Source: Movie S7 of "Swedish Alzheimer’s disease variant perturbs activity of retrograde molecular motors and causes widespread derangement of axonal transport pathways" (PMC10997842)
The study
The authors culture human neurons differentiated from H9-derived neural stem cells (about 40 days in vitro), make them express tagged amyloid precursor protein (APP), either wild type or with the Swedish familial Alzheimer's disease mutation, and compare how cargoes move along axons.

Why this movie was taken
It is one of a pair (S6 and S7) for the segmental analysis of APP transport, which measures movement in each segment of a particle's path. The file has no descriptive caption; from the order used in the text it is probably Swedish APP (tagged with tRFP), with S6 the wild type, but this is not certain. Single panel: the grey signal is presumably APP fluorescence in a distal axon; coloured balls appear to be particles detected by the Imaris tracking software, and coloured lines their tracks, coloured by time (bar labelled Time, blue to red). Live confocal imaging was at 2 or 4 frames per second for 30 or 60 s; about 60 distinct frames would fit 30 s at 2 per second. No clock. Scale bar probably 10 µm, as in the matching figure. Which end faces the cell body is not stated.

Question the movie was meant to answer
How do individual APP particles move along the axon, in which directions, how far and how steadily?

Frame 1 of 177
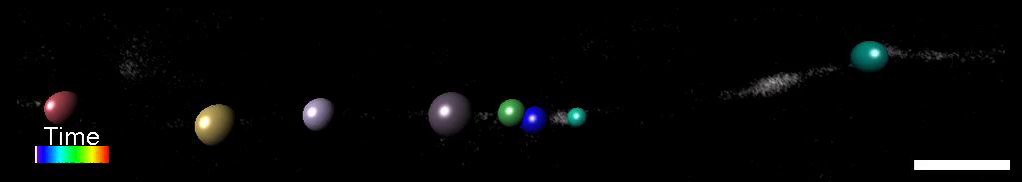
This is a distal axon of a human neuron, a thin cable packed with microtubules whose plus ends, as known from other neurons, nearly all point away from the cell body. APP is a transmembrane protein, so it moves only as a passenger in membrane. Vesicles leaving the Golgi are pulled outward largely by kinesin-1, while dynein hauls APP-containing endosomes and other degradative carriers back. Many carriers bear both motors, so a particle may run, pause or reverse. The Swedish mutation, probably carried here, sits at the β-secretase site and increases cleavage there; the experiment asks whether movement changes too, by scoring each segment of a particle's path.

At the start, eight detected APP particles are spread over roughly 85 µm of axon. Four lie within about 13 µm, then some 30 µm passes before the next. The balls mark detections and are micrometres wide, so they do not show the size of the carriers, which are usually far smaller. Fainter APP signal traces the shaft and thickens into an unmarked, elongated patch inside that gap, perhaps a varicosity holding slow or parked cargo. No tracks exist yet, so neither motion nor direction can be judged.

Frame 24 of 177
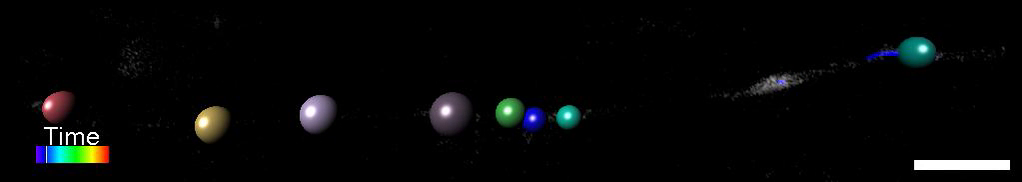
One APP carrier is now on a directed run, while its neighbours stay put. The particle just beyond the elongated patch sets off within the first second and travels about 5 µm along the shaft at a nearly even pace, away from the main group, leaving a smooth track with no reversal. If the whole recording lasts 30 s, as its 60 distinct time points would give at 2 per second, that is roughly 1.3 µm/s (half that if 60 s). Steady travel at this pace suggests motor-driven transport along microtubules, since diffusion would wander back and forth; tagged APP in rat cortical axons moves at about 1 µm/s or faster in both directions (PMC3889811). Kinesin-1 or dynein could each be pulling, because the direction of the cell body is unknown.

The other seven particles only jitter by a micrometre or less, as expected of carriers that are tethered, paused or held by balanced motors. The patch also stays in place, which supports parked cargo in a varicosity. Brief detections there and ahead of the runner, and one parked particle's momentary loss, probably reflect dim signal crossing the detection threshold, rather than carriers arriving or leaving.

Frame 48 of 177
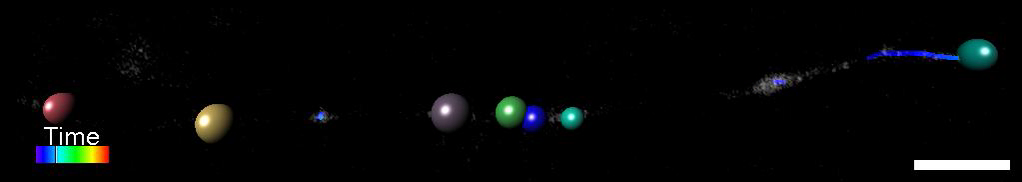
The same APP carrier keeps running and never turns back: it covers about another 6 µm along the shaft, bringing the run to roughly 11-12 µm. Its average pace, about 1.5 µm/s if the movie lasts 30 s or half that if 60 s, is at least as fast as before. The steps are uneven, which could mean brief slowing as motors detach and rebind, or just error in locating a dim particle. Such persistence suggests that one motor type dominates, probably with several motors sharing the load so that losing one does not end the run. The carrier passes faint APP signal in the shaft without stopping; a one-off detection there is too brief to count as a second carrier or a split.

The other seven particles and the varicosity-like patch stay put. Two of the parked particles lose their marker at times, yet APP signal remains beneath, which supports detection dropout rather than departure. Stalling is therefore local to each cargo, not a failure of transport along the whole axon.

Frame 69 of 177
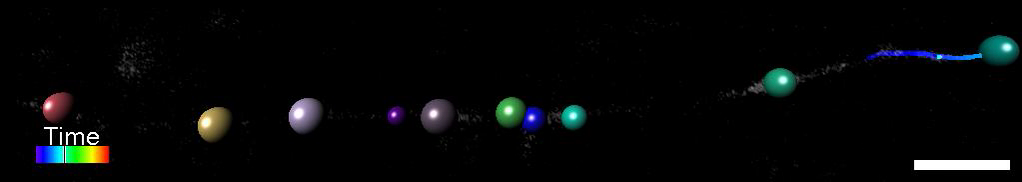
The running APP carrier has nearly stalled. It advances about 1 µm, then gains less than 0.5 µm over roughly half this interval before creeping on, for a total of only 2-2.5 µm against 6 µm in the previous interval. It still does not reverse. The motors have probably detached or met resistance, from an obstacle on the microtubule or an opposing motor; the frames cannot separate these.

As the interval ends, two carriers that had been parked shift about 1-1.5 µm the opposite way along the axon. The carriers on either side of this pair hold position, so the axon itself is not sliding. If the shifts continue, parked cargo can re-engage motors and both directions of transport operate in this axon; so far the steps barely exceed earlier jitter.

APP in the varicosity-like patch is detected repeatedly without leaving, which supports local retention. A faint new detection between the two shifting carriers is too brief to interpret.

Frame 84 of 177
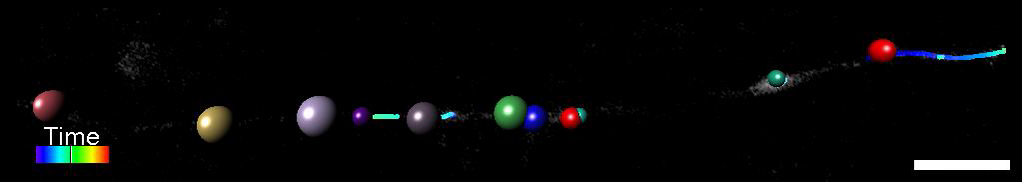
A second APP carrier now begins a directed run, opposite to the first, so this axon carries APP both ways. It is the faint detection set aside last time as too brief to interpret; it persists and is a real particle. It barely moves at first, then covers about 3.5 µm without reversing, most of it in the second half of the interval: roughly 2.5 µm/s if the movie lasts 30 s, half that if 60 s. The abrupt start suggests that motors engaged or won against an opposing set. With oppositely directed runs on uniformly polarized microtubules, kinesin probably drives one carrier and dynein the other.

The carrier just behind it creeps the same way, about 1.5 µm, and slows. The one ahead drifts back by about 1 µm, so its earlier shift was not the start of a run. The first runner creeps slightly, then its detection ends at the field edge; it probably left, though dimming is possible. APP in the varicosity stays put despite intermittent detection.

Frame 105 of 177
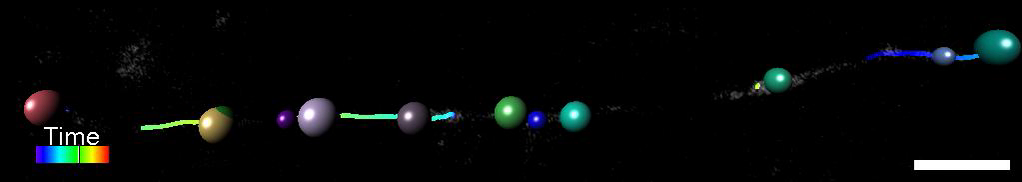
Three APP carriers have now made long runs. The one travelling opposite to the first covers another 8 µm without reversing: about 2.7 µm in the first half of the interval, then roughly twice as far in the second. It passes a parked carrier, which holds its place, so stationary cargo need not block the axon. The mover probably uses another microtubule or sidesteps.

A newly detected third carrier runs about 8 µm the other way, the same direction as the first runner. It is moving fast as soon as it is detected and keeps a fairly even pace until it reaches another parked carrier. Its mean, roughly 2.8 µm/s for 30 s or half that for 60 s, suggests motors working with little opposition. Both directions thus operate within the same stretch.

The follower creeps about 1 µm. The outermost carrier, parked until about the time the first runner disappeared, is edging outward, now by about 1.5 µm in all. Other parked particles and the varicosity stay put. After about 4 s without a detection at the opposite field edge, a carrier re-enters where the first runner left; it may be that carrier turning back out of view, or a new arrival.

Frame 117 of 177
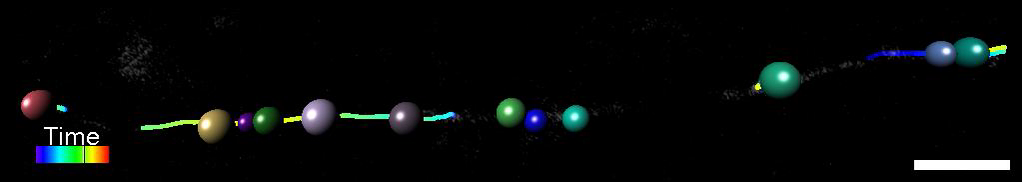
The carrier that re-entered where the first APP runner left now travels about 3 µm back along that runner's path, its new track beside the old one. At roughly 1.4 µm/s (30 s movie, or half that for 60 s), the return resembles the outward pace. If it is the same carrier, as the tracker assumes by joining both legs, the opposing motor type took over while it was out of view. A separate arrival remains possible, because the turn itself was not seen.

The second and third runners now meet head-on and appear to pass, each covering just over 4 µm at around 2 µm/s (or half that). They probably use different microtubules or opposite sides of one. Swapped identities after a collision and reversal cannot be excluded, but steady motion on both sides favours passing. The third runner also clears the parked carrier it had reached.

The follower and the outermost carrier near the opposite end creep only about 1 µm or less; other parked cargo and the varicosity stay put.

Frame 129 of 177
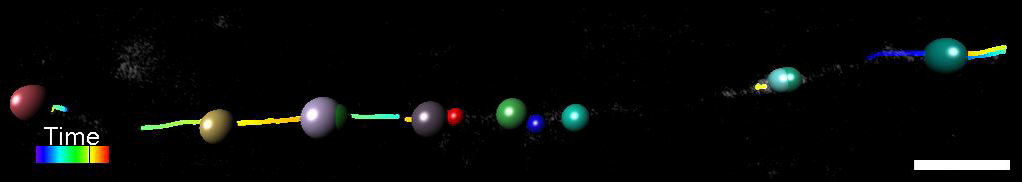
An APP carrier has now reversed in full view. The follower that had been creeping behind the second runner retraces about 2.5 µm of its path, starting at about 1.6 µm/s and easing to about 0.9 µm/s for a 30 s movie (half that for 60 s). Like the returning first runner, which moves on by about 2.5 µm, it probably carries both motor types, with the opposing set now winning.

The third runner is the most vigorous, covering about 7 µm, or 3-3.5 µm/s (or half that), and starting to emerge beyond another parked carrier without dislodging it. Its sustained run fits passing rather than swapped identities at the head-on meeting. The second runner instead slows, then is lost from view beside the parked carrier it had reached; its marker may be hidden or its signal too dim, so a stop is not certain.

The outermost carrier creeps outward by almost 1 µm again. Its small shifts keep the same direction and now total about 3 µm, so it is slowly transported rather than parked. Other parked cargo and the varicosity stay put. The newest brief detections cannot yet be called carriers.

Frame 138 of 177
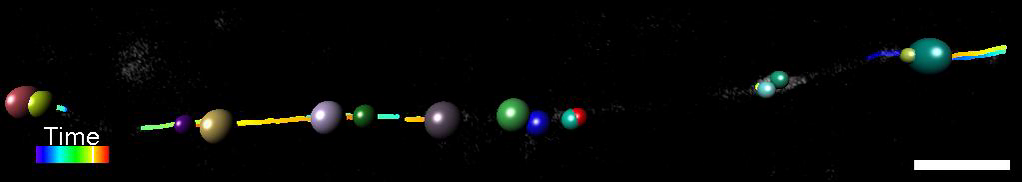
The second APP runner did not stop at the parked carrier: it emerges on the far side and moves on in its original direction, gaining about 2 µm after it reappears at roughly 2 µm/s (30 s movie; half that for 60 s). Its marker was most likely hidden behind the parked one, and a fresh arrival is less likely. It is the second stationary cargo this carrier has passed, which supports parallel microtubules or sidestepping.

The third runner, heading oppositely, clears another parked carrier and advances about 3 µm, but each step is shorter than the last, from roughly 2.3 down to 1.7 µm/s (or half). Motors may be detaching or meeting opposition.

The first runner continues its return by about 1.7 µm and the follower by about 1.4 µm, each slowing at the end. The follower's persistence argues that its reversal was a real switch of dominant motor, not jitter. The outermost carrier creeps about 0.7 µm farther outward, and a second carrier appears beside it, too recently to judge. The other parked cargo and the varicosity stay put; a new detection beside the first runner is too brief to interpret.

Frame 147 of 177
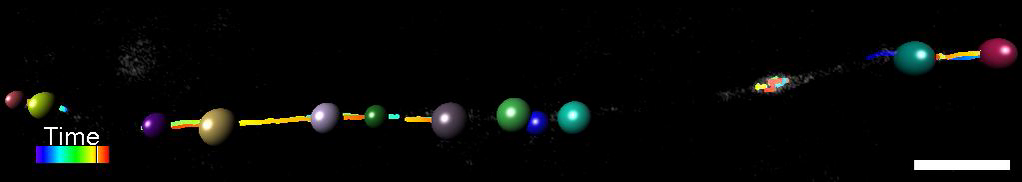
The third APP runner has slowed to a creep after crossing most of this stretch: it gains about 1.2 µm, at roughly 0.6-1 µm/s, and picks up slightly at the end, so the shrinking steps led to slowing rather than a full stop. The second runner keeps its original direction, covering about 3 µm at roughly 2.1 µm/s (30 s movie; half that for 60 s), fastest mid-interval. It nears the place where the third runner's track began, so this stretch carries traffic both ways at once. Slowing thus remains specific to each cargo, perhaps through motor detachment or opposition.

The first runner continues back by about 1.6 µm but hardly advances at the end. The follower gains about 0.7 µm, slowing as it reaches the place where it was first parked, so its round trip is complete.

The outermost carrier reaches the field edge after creeping outward for about 11 s. The carrier beside it is real: it moves inward by almost 1 µm, then turns back outward. Another detection appears at the opposite edge, where the first runner left and returned, and is still too brief to judge. In the varicosity, tracks wander within 3-4 µm, as expected for retained cargo. Other parked carriers stay put.

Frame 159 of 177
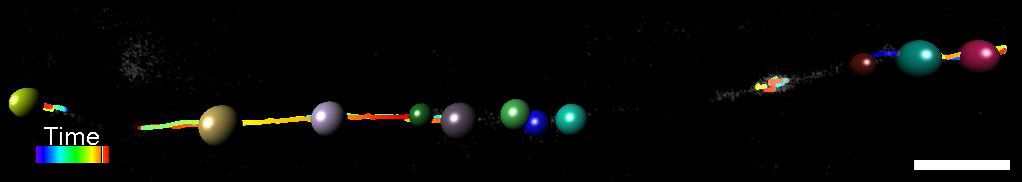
The third APP runner has gone from creeping back to a sustained run. It advances about 4.7 µm in its original direction, averaging roughly 2.4 µm/s (30 s movie; half that for 60 s), but unevenly: it slows midway, then gains about 2 µm in a final burst. Its earlier slowing was therefore a hesitation, probably ended when more motors engaged or opposition eased. Ahead of it, the follower creeps only about 1 µm, settling close to where it was first parked, so its outward and return legs cancel.

The first runner hardly moves, so its last hesitation has become a stall short of its origin. Behind it, the carrier newly detected at the field edge is real: it moves about 2 µm inward the same way. One carrier can therefore stall while the next still runs along the same stretch. The second runner advances about 1.5 µm, then is lost where the third was first detected. Perhaps the axon leaves focus there, so this need not mark a stop.

The outermost carrier is gone at the field edge, so it probably left. Its companion keeps moving outward by nearly 2 µm, confirming that it reversed. Other parked cargo and the varicosity stay put, and a new detection near the first runner's origin is too brief to interpret.

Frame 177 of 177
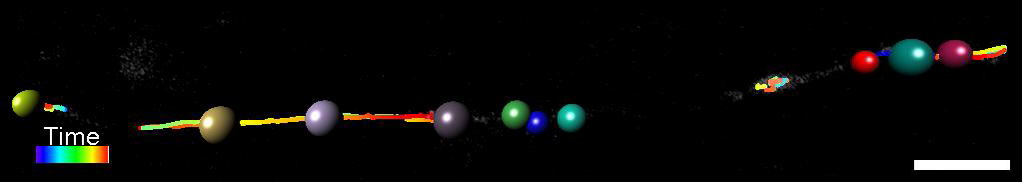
The APP carrier in the wake of the first runner keeps going. It moves about 2.6 µm farther inward, hesitating midway, then covers about 1.4 µm in the final third, roughly 1.4 µm/s (30 s movie; half that for 60 s), so its motors have probably re-engaged. The first runner ahead stays nearly stalled, gaining under 1 µm and ending short of its origin.

The third runner gains about 1.2 µm, stalls, then is lost beside the follower, which is parked again where it began; the runner may be hidden or too dim, so its fate is unknown. The second runner does not reappear. The companion of the departed outermost carrier edges outward by about 1 µm, then turns inward again by about 1 µm. This second change of direction could be another switch of motors or jitter. The detection near the first runner's origin vanishes and returns in place, suggesting faint stationary cargo. The varicosity stays put.

Overall, a minority of carriers run both ways, pausing and reversing, so net displacement hides much of their travel. Segmental analysis captures this; one axon cannot show a Swedish mutation effect.

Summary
APP crosses this axon as a membrane passenger, probably pulled by kinesin and dynein in opposite directions along microtubules. The movie has 60 time points, or 30 s at 2 per second; double the times and halve the speeds if it lasted 60 s. Within the first second one carrier set off, running some 14 µm, slowing from about 9 s and leaving the field near 13 s. About 4 s later a carrier re-entered there, probably the same one, and retraced almost 10 µm before stalling near 24 s; another followed it inward. From 12-14 s a second carrier ran roughly 26 µm the opposite way. A third, running in the first's outward direction, met it head-on near 19 s, and they appeared to pass. The third slowed around 23-24 s, then sped up again, reaching about 30 µm before being lost beside the follower. The follower, a short-range carrier, moved about 4.5 µm and returned to its origin. The outermost carrier stayed parked until about 13 s, then crept some 4 µm outward and left. Most other carriers, and the varicosity-like patch, stayed put.

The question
Partly answered. Individual APP particles move both ways: frames 69-117 show opposite runs in the same stretch. Distances range from jitter of about 1 µm, through slow creeping over 4 µm, to runs of 14-30 µm. Movement is unsteady: active segments average about 1-3.5 µm/s, broken by slowing (frames 48-69 and 138-147), stalls (frames 144-165) and reversals (the follower, frames 117-147). For comparison, tagged APP in rat cortical axons moves at about 1-9 µm/s outward and 1-5 µm/s back (PMC3889811). The follower's round trip shows why net displacement understates travel.

Anterograde and retrograde cannot be assigned, because the cell body's side is unknown. Duration is uncertain, and lost detections blur some paths. One axon cannot show any Swedish effect.

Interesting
1. Runners pass parked carriers and each other without visibly dislodging them. Parallel microtubules or sidestepping motors could explain this. Passing parked cargo is fairly certain. The head-on pass is likely too: in the unmarked recording of this axon (Movie S5), the two dim paths cross as straight lines. Swapped identities are not strictly excluded. Two-colour or photoactivated APP with super-resolved microtubules would test it.

2. Three neighbouring carriers and the varicosity-like patch hold APP throughout, while no detected run crosses the gap between them. The follower also leaves a dimmer, stationary APP patch behind (clearest in Movie S5) and returns to it. Such places could be tethering sites, or compartments where APP meets β-secretase. Retention is clear, its cause speculative, and the quiet gap may be chance or dim signal. Longer imaging with synaptic, endosomal and BACE1 markers, plus photobleaching, would help.

3. The follower reverses in full view, as does, over a few micrometres, the companion of the outermost carrier. The first runner probably does too, but it turns out of view, so a new arrival is possible. Reversal suggests that both motor types stay bound to one carrier and that dominance switches. Purified dynein and a kinesin-3 on vesicles can produce such reversals without added regulators (PMC10662051), so no switch signal need be assumed. I am confident of the follower's reversal, but not of the mechanism. Acute inhibition of dynein or kinesin-1 would test it, with co-imaged adaptors: calsyntenin-1 is one link between APP and kinesin-1 (PMC6896704), whereas JIP1 knockdown did not change APP movement in rat neurons (PMC3889811).

